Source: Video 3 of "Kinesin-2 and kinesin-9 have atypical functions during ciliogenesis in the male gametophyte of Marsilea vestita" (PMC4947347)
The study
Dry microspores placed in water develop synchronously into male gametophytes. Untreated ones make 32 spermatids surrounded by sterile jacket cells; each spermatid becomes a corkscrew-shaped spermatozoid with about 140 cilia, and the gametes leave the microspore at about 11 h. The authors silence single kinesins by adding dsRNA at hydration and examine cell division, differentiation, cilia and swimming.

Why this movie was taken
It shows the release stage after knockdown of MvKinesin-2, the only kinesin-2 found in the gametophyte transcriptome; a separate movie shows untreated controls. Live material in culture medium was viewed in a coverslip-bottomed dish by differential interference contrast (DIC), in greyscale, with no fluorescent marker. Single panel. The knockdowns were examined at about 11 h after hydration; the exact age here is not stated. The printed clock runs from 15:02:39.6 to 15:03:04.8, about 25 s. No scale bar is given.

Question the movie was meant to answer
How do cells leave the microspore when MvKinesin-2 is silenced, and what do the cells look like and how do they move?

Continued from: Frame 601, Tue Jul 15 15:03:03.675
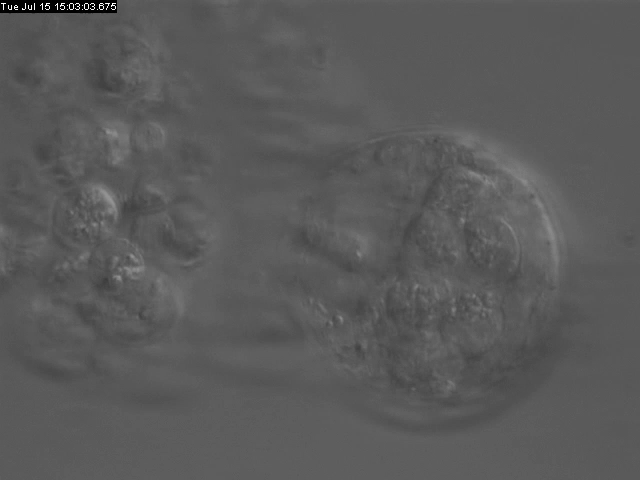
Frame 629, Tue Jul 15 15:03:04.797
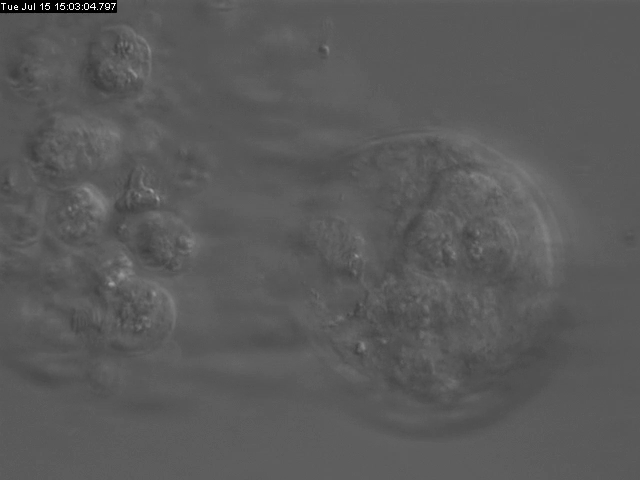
The gametophyte ends the recording stalled: no cell crosses the opening, the retained pair stays within its curved boundary, and the released cells barely drift. The abrupt change in their appearance is a focus shift, not new discharge.

For the last half second or so the view is steady, and the released cells stay rounded, with coarse granules, probably plastids, off-centre in several. The small body still holds its ridged projection upright on its granule cluster, resembling a small untreated spermatozoid seen from the side but without rotation.

A short stack of evenly spaced bars stands beside the large lower cell while its granules stay sharp, and keeps its place. This too is probably a coil seen from the side that is not spinning.

Overall, this gametophyte forms separate cells and expels some, probably by internal pressure. At least a few of them appear to carry a coil, so neither division nor coiling was wholly blocked. Untreated spermatozoids filmed for the same study may also stay in one place, but they spin vigorously there, and their coil bars travel; these do not. Weak or absent ciliary beating after MvKinesin-2 silencing is therefore better supported than a failure to elongate, although cilia themselves are not resolved and one gametophyte proves neither.

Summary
The *Marsilea* male gametophyte divides inside its spore wall, then opens and expels its gametes. Here, after MvKinesin-2 silencing, some material is already outside at 15:02:39.6. Between about 15:02:40.4 and 15:02:46.9, the contents bulge and several large, rounded, granular cells appear outside the spore, pushing earlier material aside. Between about 15:02:47 and 15:02:49.3 one cell can be followed through the opening, crossing in about 2 s before it slows and stops; at about 15:02:49.7 a smaller one appears below it within 80 ms, probably expelled suddenly. An oval released cell becomes nearly round, as soft cells would after squeezing. Swelling of the contents probably supplies the force.

After about 15:02:50 no further cell is seen leaving, and the released cells merely spread apart. Deeper focus shows a pair of cells and other rounded bodies retained within the spore to the end (15:03:04.8). Granules rearrange gently in released cells but hardly in retained ones, suggesting slow turning or jostling. Short ladders of bars, probably coils, stand still on several released bodies (15:02:52.3, 15:02:54.9, 15:02:57.3, 15:03:00.5, 15:03:04.8). Shared shifts, especially from 15:03:02.7 to 15:03:03.7, are dish movement.

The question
The movie answers this partly. Release is clear: cells leave in bursts through one side, apparently pushed out, then release stalls with cells retained. Most released cells look rounded, and some may be jacket cells, but at least a few carry a ladder-like coil resembling that of untreated spermatozoids in this study's control movie. None swims away. That alone is not a defect, since an untreated spermatozoid in that movie also stays roughly in place; but it spins, its coil bars travel along the cell, and untreated cells already churn before they disperse. Here the bars keep their places and frame-to-frame change, relative to contrast, is roughly a third of that in the untreated spinning cell. The view therefore supports cells that divided and partly coiled but beat weakly or not at all. Cilia are not resolved. With one gametophyte, 25 s and controls filmed on other days, the defect cannot be firmly assigned to the knockdown.

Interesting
1. Released cells differ clearly in size (15:03:00.5, 15:03:04.8). Some divisions may have failed or been unequal, though jacket cells and focal depth could explain it. My confidence is low to moderate. Serial sections or confocal stacks with nuclear, wall and spermatid markers would test it, compared with controls.

2. Coil and motility may have come apart. Ladders of bars sit beside a granular cell at about 15:02:54.9, on the small body from about 15:02:57, and beside the large lower cell at 15:03:00.5 and 15:03:04.8, without the travelling seen in an untreated spinning cell. Kinesin-2 carries ciliary cargo toward the tip in other organisms (PMC10787775), so cilia could be short, missing or inactive on a formed coil; the cells may also be damaged or not yet active. My confidence is moderate that these are coils, and lower about the cause. Tubulin and centrin staining of the same cells, after high-speed imaging, would separate these.

3. Granules, probably plastids, sit to one side in several rounded cells (15:02:46.9, 15:03:04.8). Cytoplasmic polarity may be retained in cells that look rounded. I am fairly sure of the asymmetry in this view, but not of its cause. Chlorophyll or starch imaging with basal-body and nuclear labels would test it.

